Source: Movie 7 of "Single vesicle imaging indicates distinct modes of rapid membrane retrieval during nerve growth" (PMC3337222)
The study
The authors culture spinal neurons from stage 22 Xenopus laevis embryos and film the growth cone, the motile tip of the extending axon. In other movies they briefly label the surface membrane with a fluorescent dye to follow membrane uptake, and they use label-free movies like this one to look at the changes in growth cone shape.

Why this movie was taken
It is a label-free companion to a dye-labelling movie, made to watch the filopodia (thin finger-like extensions) of a growth cone. Single panel, differential interference contrast (DIC), 100x oil objective; no dye or fluorescent marker, so grey levels show relief and not any particular molecule. No drug treatment is mentioned; cultures were normally on uncoated glass at room temperature, 12 to 20 h after plating. The black arrow is static and marks the filopodia of interest. One frame every 2 s (0.5 Hz), clock in minutes:seconds, 00:00 to 00:34. Scale bar 5 µm.

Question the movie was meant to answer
How do the filopodia of a growth cone, especially those at the arrow, behave over about half a minute?

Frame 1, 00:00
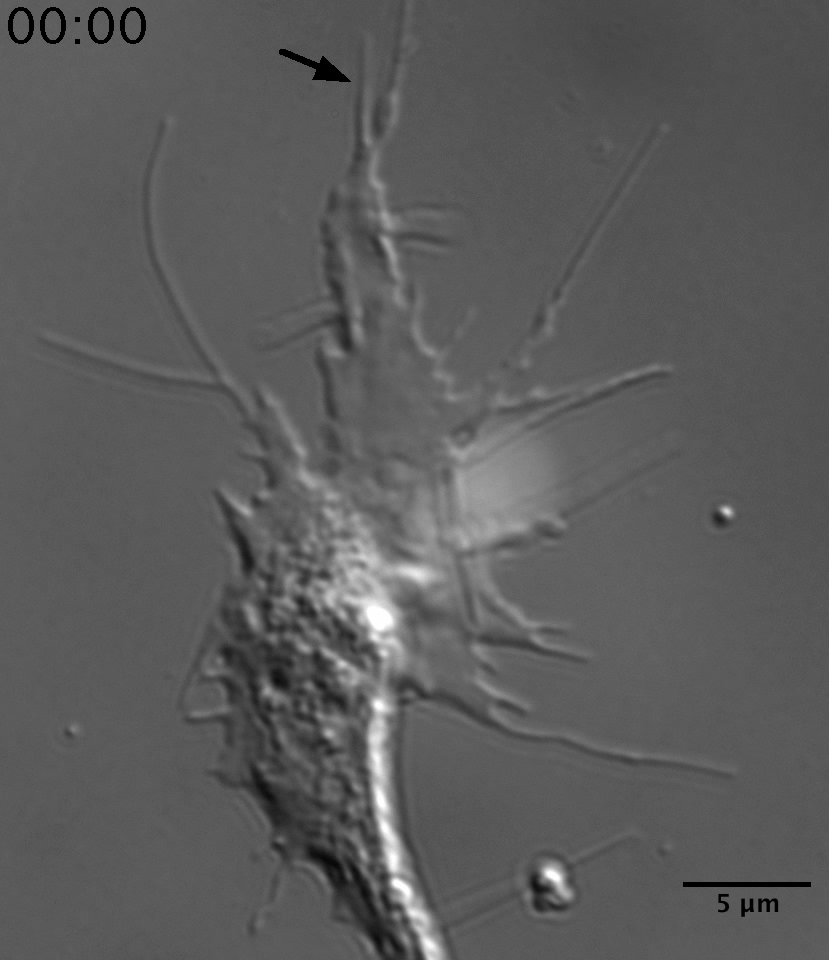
This growth cone is the motile tip of a *Xenopus* spinal axon, and it is spread and actively exploratory in form. The axon enters from below and widens into a thick central domain, whose coarse relief suggests densely packed vesicles and other organelles. Ahead and to one side, the cell flattens into a thin, smooth lamella, typically an actin meshwork that excludes most organelles. Filopodia radiate from its margins, several about 10 µm long, and one lamellar tongue tapers forward to the arrowed pair.

In growth cones generally, each filopodium holds a bundle of parallel actin filaments that grow at the tip while myosin-driven retrograde flow draws them back. The balance sets extension or retraction, and adhesion to the substrate lets a filopodium hold tension. On uncoated glass that adhesion may be patchy, so some filopodia could be free to swing.

The arrowed filopodia lie side by side and meet near their bases, so they could zip together, separate or slide. Any merging or withdrawal would also leave membrane to be rearranged or retrieved, which is probably why the authors filmed this behaviour beside their dye work. DIC shows shape only, so it cannot reveal membrane uptake, and one frame cannot say which filopodia are growing.

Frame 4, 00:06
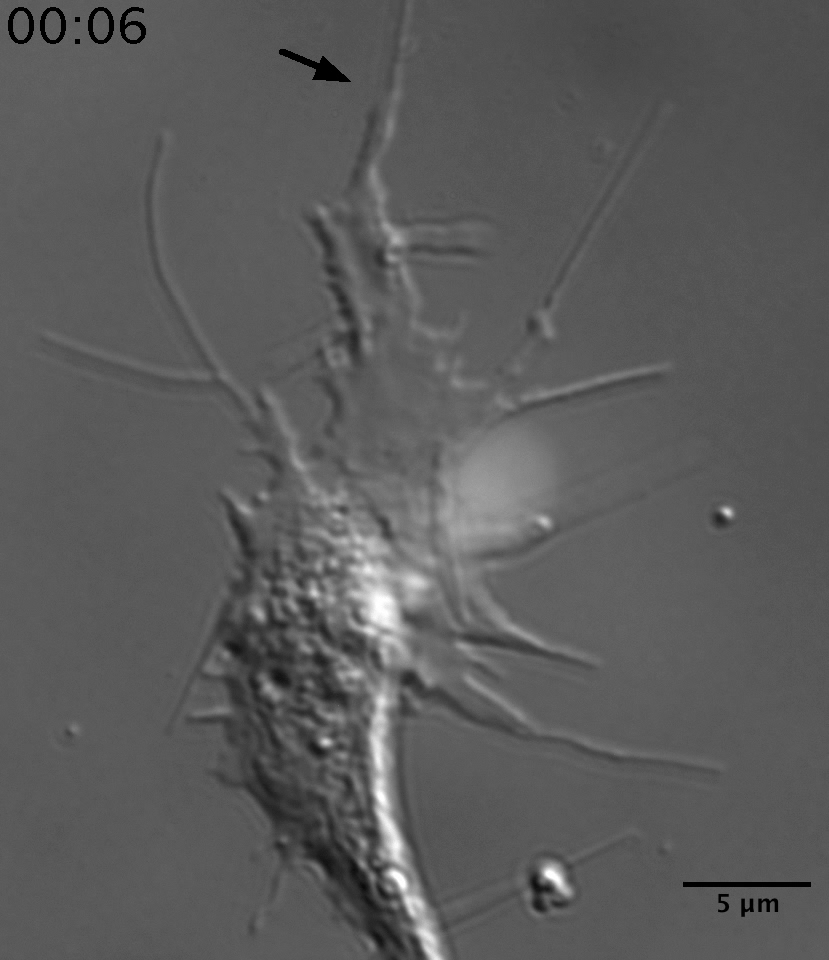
The arrowed filopodia have come together side by side. The shorter one, with about 4 µm free at the start, leans across by 00:02. Brief streaks beside its neighbour then suggest its outer part was still moving during recording, and a narrow gap remains near the base. By 00:06 the gap has largely closed, a thickened base ends in a step, and beyond it only one strand is seen; the shorter one's outer 2 to 3 µm can no longer be told apart. Actin-driven withdrawal is too slow to remove that length in 4 s (retrograde flow in sensory growth cones is near 0.08 µm/s [PMC4713067]). More likely a loosely attached shaft swung across and zippered on by membrane adhesion. Whether membranes fused or actin bundles joined cannot be seen.

This is not unique to the arrowed pair. On the lamella side, a forked pair closes into one process, neighbouring filopodia above it converge, and a short filopodium lengthens and meets the long one below, so lateral capture seems common here. Meanwhile, a filopodium on the opposite flank extends by roughly 1 µm, whereas the forward one of two long filopodia sharing a forked base draws back about 0.5 µm. The forward tongue's margin becomes more ragged, with a spike standing free, perhaps as the lamella between its ribs withdraws.

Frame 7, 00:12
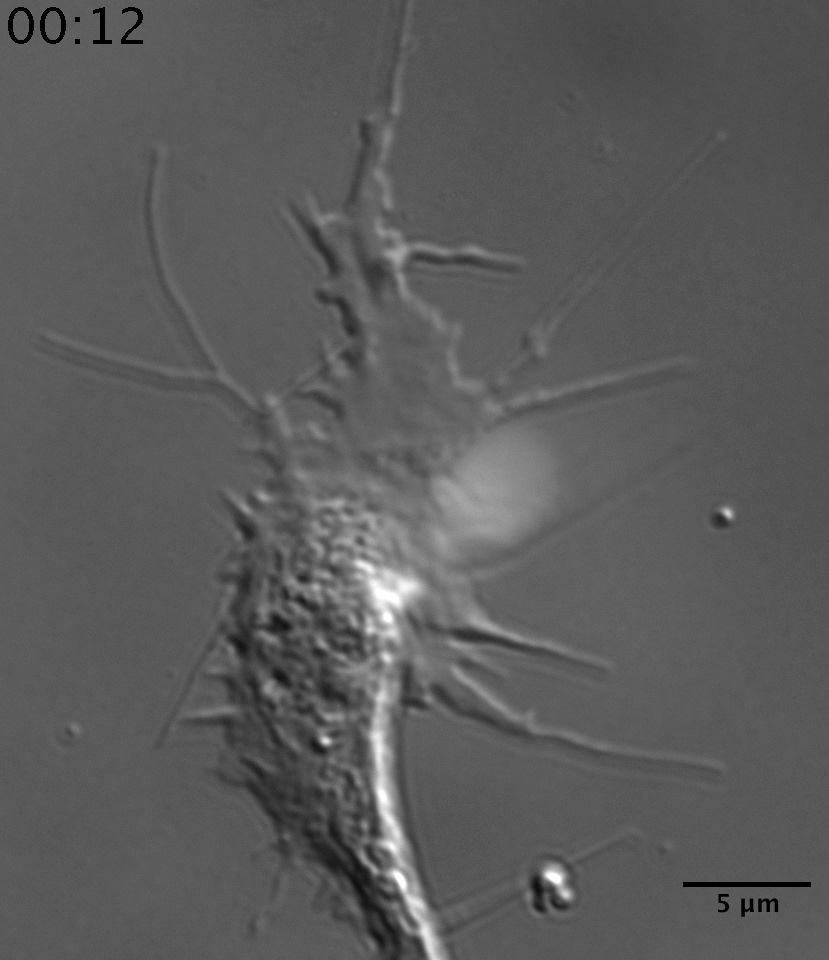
Lateral merging continues in a second pair: on the tongue's flank, two parallel filopodia close into one shaft by 00:12, which reaches about 1 µm farther out. Tip growth or sliding of one partner along the other could explain that. In fibroblasts, bundles that zip together can also grow slightly longer [PMC7296148].

The arrowed pair stays joined, but a blunt step, probably the shorter partner's tip, moves about 0.6 µm toward the base, around 0.1 µm/s, consistent with actin-driven withdrawal. Below the step, the joined base broadens from about 0.7 to 1 µm between its two edges, so the two have not condensed into one slim shaft; lamella may be spreading between them.

The long beaded filopodium swings sideways, its tip sweeping over 2 µm and fading from focus, which supports the idea of poorly attached shafts.

On the tongue's other flank, a slender filopodium that had pointed across the gap touches the base of the neighbouring filopodia by 00:08. Lamella then fills much of the space it encloses, probably by actin-driven veil advance, so contact and protrusion close the gap together. On the opposite margin of the growth cone, a bead and nearby ribs blur; lifting or a focus shift could explain this, so it is not evidence of uptake.

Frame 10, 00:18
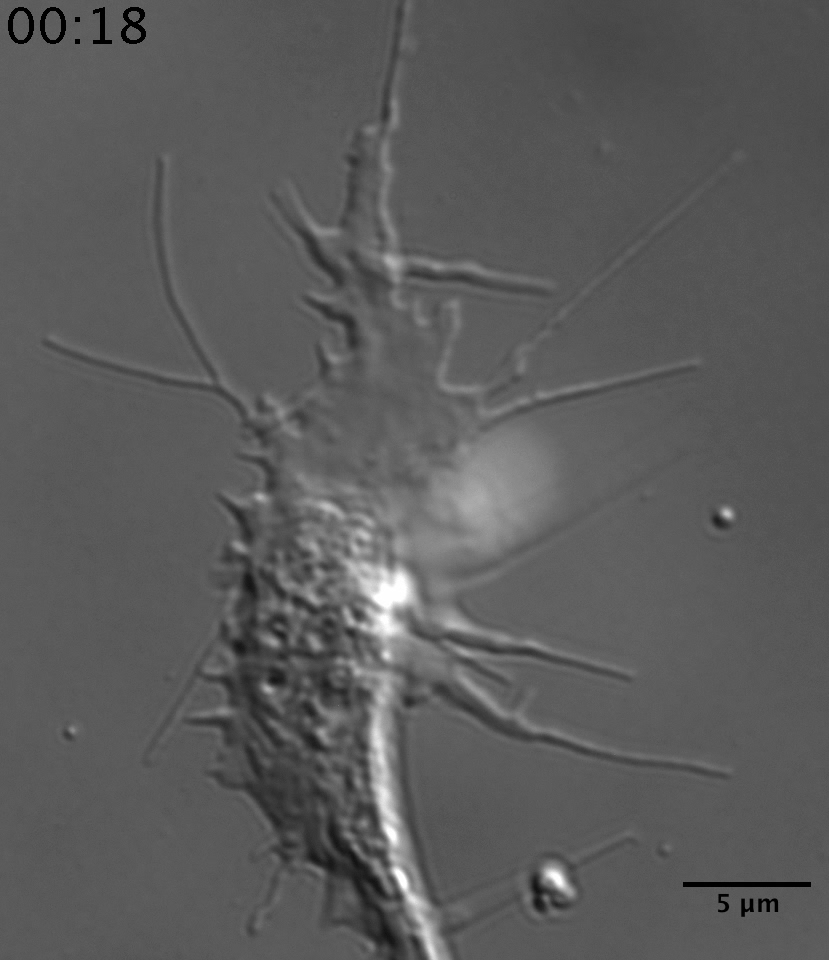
Extension and withdrawal now run side by side, so the growth cone probably sets actin balance locally. The merged filopodium on the tongue's flank lengthens steadily by about 1.4 µm, somewhat over 0.2 µm/s. One on the axon-side flank gains about 1 µm, and the thin one opposite roughly 0.7 µm. These rates fit tip polymerisation outpacing retrograde flow. On the tongue's other flank, a spike grows too: its tip advances about 0.6 µm while the margin at its root draws back a similar distance.

Below the tongue's merged filopodium, the lamella withdraws between its ribs, leaving two spikes exposed. The veil has probably lost its actin support while the stiffer bundles persist. On the other flank, the opening behind the bridging process closes, continuing the earlier veil filling.

The beaded filopodium's tip sweeps about 1 µm sideways while its bead moves about 1 µm toward the base, as retrograde flow coupled to the membrane could produce. The arrowed pair's step keeps slipping baseward, by about 0.5 µm, and the joined base widens further to about 1.3 µm, with faint texture between its edges. The shorter filopodium is thus probably being absorbed into a broadening tongue tip. A changed focal plane may explain the clearer short marginal spikes, so they need not be new.

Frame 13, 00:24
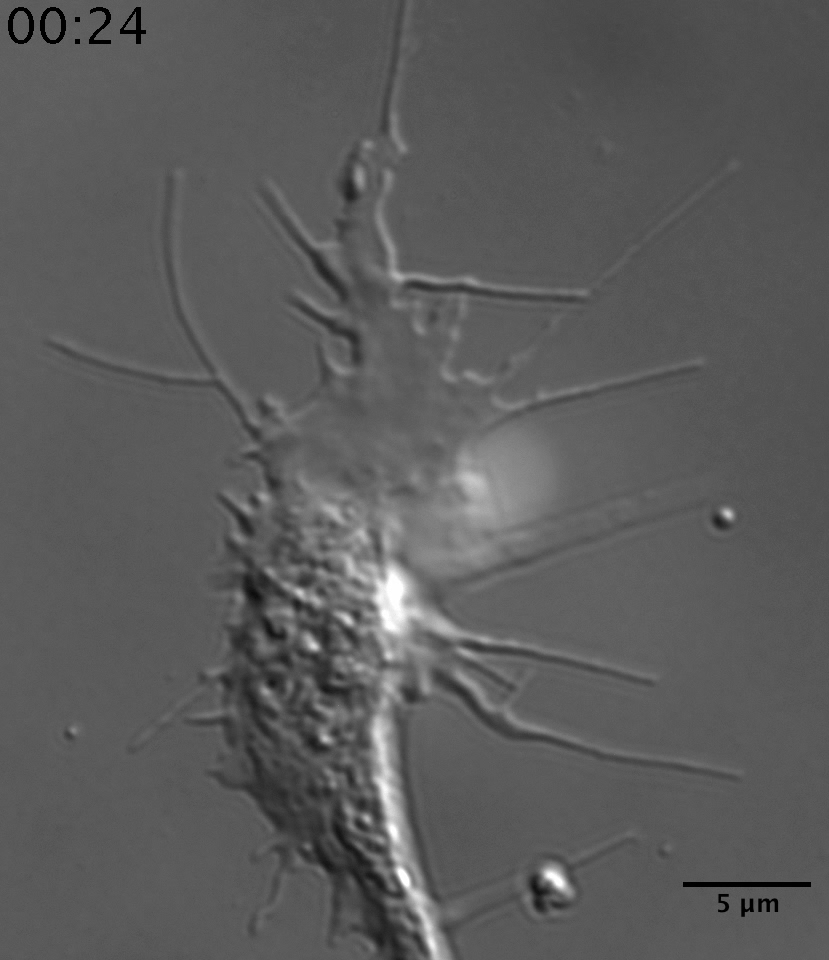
The tip of the tongue is reorganising. The step left by the merged arrowed filopodia slides baseward at about the same 0.1 µm/s as before, some 0.6 µm over the interval, so steady retrograde flow fits better than a sudden release. The joined base reaches about 1.6 µm across by 00:20, more than twice its early width. From 00:22 a rounded body rises on its margin and lengthens. Its shading runs the same way as in the filopodia and a solid particle nearby, which points to a thick fold or ruffle rather than a fluid-filled vacuole; DIC cannot show internalisation. On the opposite edge, the outline breaks, and by 00:24 its outer part kinks outward.

The flank filopodium keeps its pace of about 0.2 µm/s, and its tip meets the long beaded filopodium. A spike left exposed by lamellar withdrawal now bridges to its shaft, enclosing small gaps.

On the axon side, a filopodium's side branch grows roughly 0.8 µm and reaches a short neighbour's tip, while the filopodium above gains nearly 1 µm. So growth itself now creates contacts. Swinging goes on too: just ahead of the axon neck, two blurred filopodia sweep about 2 µm toward the axon and sharpen as separate, nearly parallel strands.

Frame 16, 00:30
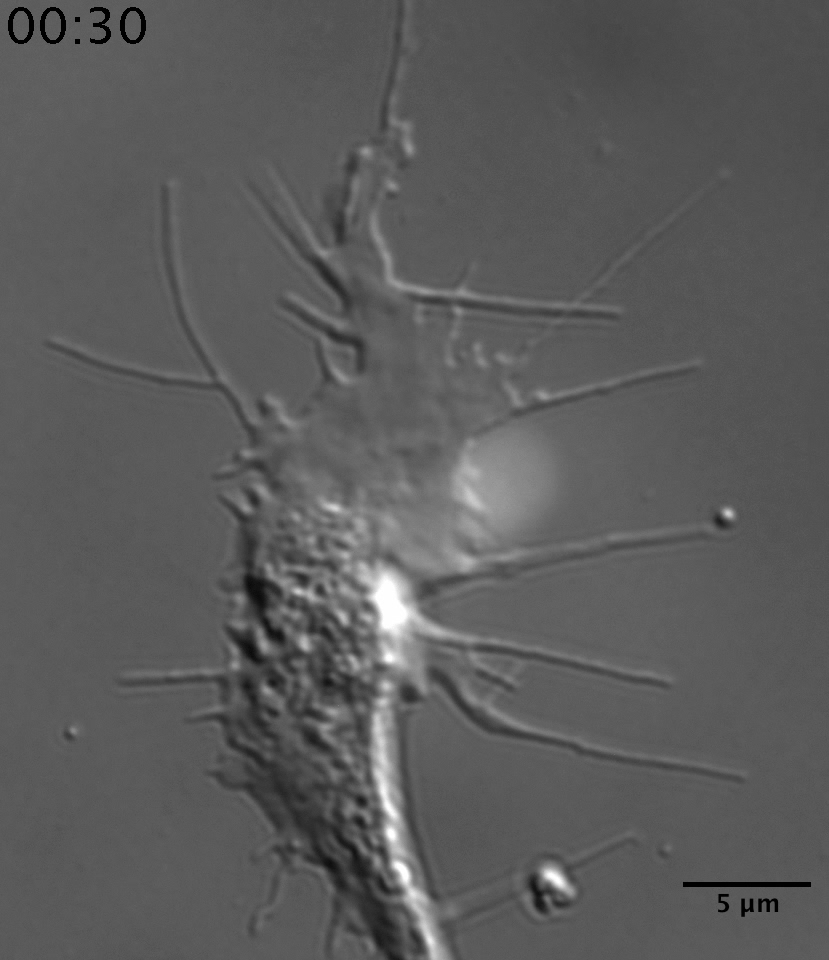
Lateral capture goes on, but not every contact leads to it. Just ahead of the axon neck, the two sweeping filopodia close by 00:26 into what looks like one sharper shaft, whose tip reaches a particle on the glass; two strands stay separable near the base, as incomplete zippering would leave. On the opposite flank, a blurred filopodium swings about 2.5 µm at its tip between 00:26 and 00:28 and comes into focus, lying where a short marginal spike had stood and probably joined to it. That is far too fast for polymerisation and again fits a weakly attached shaft.

The tongue's flank filopodium grows straight past the beaded one at roughly 0.2 µm/s without joining it, perhaps because they cross at a steep angle or at different heights. The spike below it also extends beyond its shaft. On the tongue's other side, a growing shaft resolves into two strands, by separation or refocusing.

At the arrowed pair, the two edges behave differently. The marginal fold lengthens to over 2 µm by 00:28, then flattens into a narrow strip by 00:30, as a fold unrolling would. On the other edge, the outward kink becomes a small flap about 0.7 µm wide, whose front creeps tipward along the longer filopodium while the step stays almost still. New membrane is therefore probably being protruded beside the merged shaft.

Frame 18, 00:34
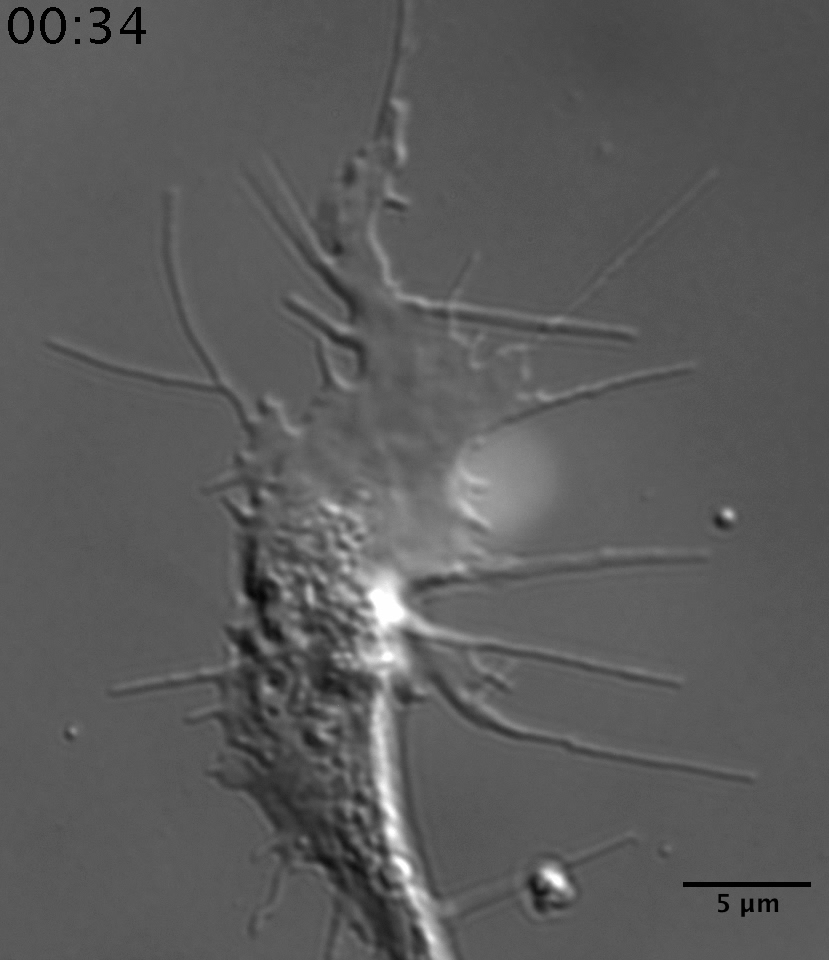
Contacts prove unequal in strength as filopodia swing, grow and drift. The shaft formed just ahead of the axon neck swings as one unit: its tip moves about 1 µm, almost all by 00:32, and leaves the particle it seemed to touch, which stays put. Its strands therefore hold to each other while the tip is weakly held. The two filopodia below it lengthen by about 0.4 µm each, near 0.1 µm/s.

The tongue's flank filopodium still crosses the beaded one without joining. Its base shifts rearward about 0.7 µm, probably with the actin network, while its net growth slows to roughly 0.1 µm/s. On the lamella side, the veil draws back slightly, leaving short ribs exposed.

At the arrowed pair, the flap's front advances another 0.8 µm tipward, near 0.2 µm/s, while the step on the opposite edge slips baseward again. Such steady, opposite movement fits local protrusion or an edge unrolling better than refocusing. A small sideways stub lengthens lower on the same margin, and where the fold flattened, a thin veil now seems to spread from the other edge. So the joined filopodia have not resolved into one uniform shaft after half a minute; their base has become a broad, ragged tongue tip.

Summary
This growth cone explores by remodelling its edge while its organelle-rich central domain stays in place. In growth cones generally, filopodia lengthen by actin assembly at their tips and are drawn back by retrograde flow. Here some shafts also swing, probably because adhesion to glass is weak, though filopodia can also bend at their base as they search [PMC9068697]. Between 00:00 and 00:06 the arrowed pair zippers together, too fast for actin-driven retraction. Other neighbouring shafts also converge, and by 00:12 two filopodia on the tongue's flank form one, which then extends at about 0.2 µm/s and slows after 00:30. Between 00:12 and 00:18 the lamella advances on one side of the tongue and draws back on the other, so protrusion is controlled locally. The arrowed pair's joined base broadens from about 0.7 to 1.6 µm by 00:20. A marginal fold rises on it from 00:22 and flattens by 00:30, while a flap grows tipward on the opposite edge from 00:26. By 00:26 two filopodia ahead of the axon neck have closed into one shaft. By 00:32 it has swung away from the particle its tip had seemed to touch.

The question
The movie partly answers the question. The arrowed filopodia join side by side within seconds (00:00 to 00:06). The step that is probably the shorter one's tip then slips baseward, near 0.1 µm/s on average, to the end. Instead of condensing into one slim shaft, their base widens and becomes a ragged, ruffling tongue tip by 00:34. The flank pair (00:00 to 00:12) and the pair near the axon neck (by 00:26) also join, so lateral capture is common in this growth cone. Growth, withdrawal and swinging continue alongside it. The movie cannot show whether membranes fuse, actin bundles merge or membrane is internalised. The 2 s interval misses the first contact, focus blurs some shafts, and this is only one growth cone.

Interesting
First, two long filopodia share a forked base, yet from 00:00 to 00:34 the forward one's tip draws back by about 2.6 µm, about 0.08 µm/s, while its partner barely changes. This suggests tip-by-tip control of actin assembly. I am fairly confident of the shortening but less sure of the cause. Labelled actin with a tip protein such as Ena/VASP would test it.

Second, the tongue's flank filopodium lengthens while its base moves rearward by nearly 2 µm between 00:12 and 00:34, near 0.1 µm/s. The arrowed pair's step moves back at a similar rate, so both are probably carried by the same retrograde flow. The movement is clear and the link moderately likely; actin speckle imaging with and without blebbistatin, and a laminin substrate, would test it.

Third, nearly parallel shafts zipper, whereas the flank filopodium crosses the beaded one without joining (00:30, 00:34). Contact angle may decide capture, but a height difference is equally possible. Fast three-dimensional membrane imaging of many contacts, or pushing shafts together with optical tweezers, could separate these.

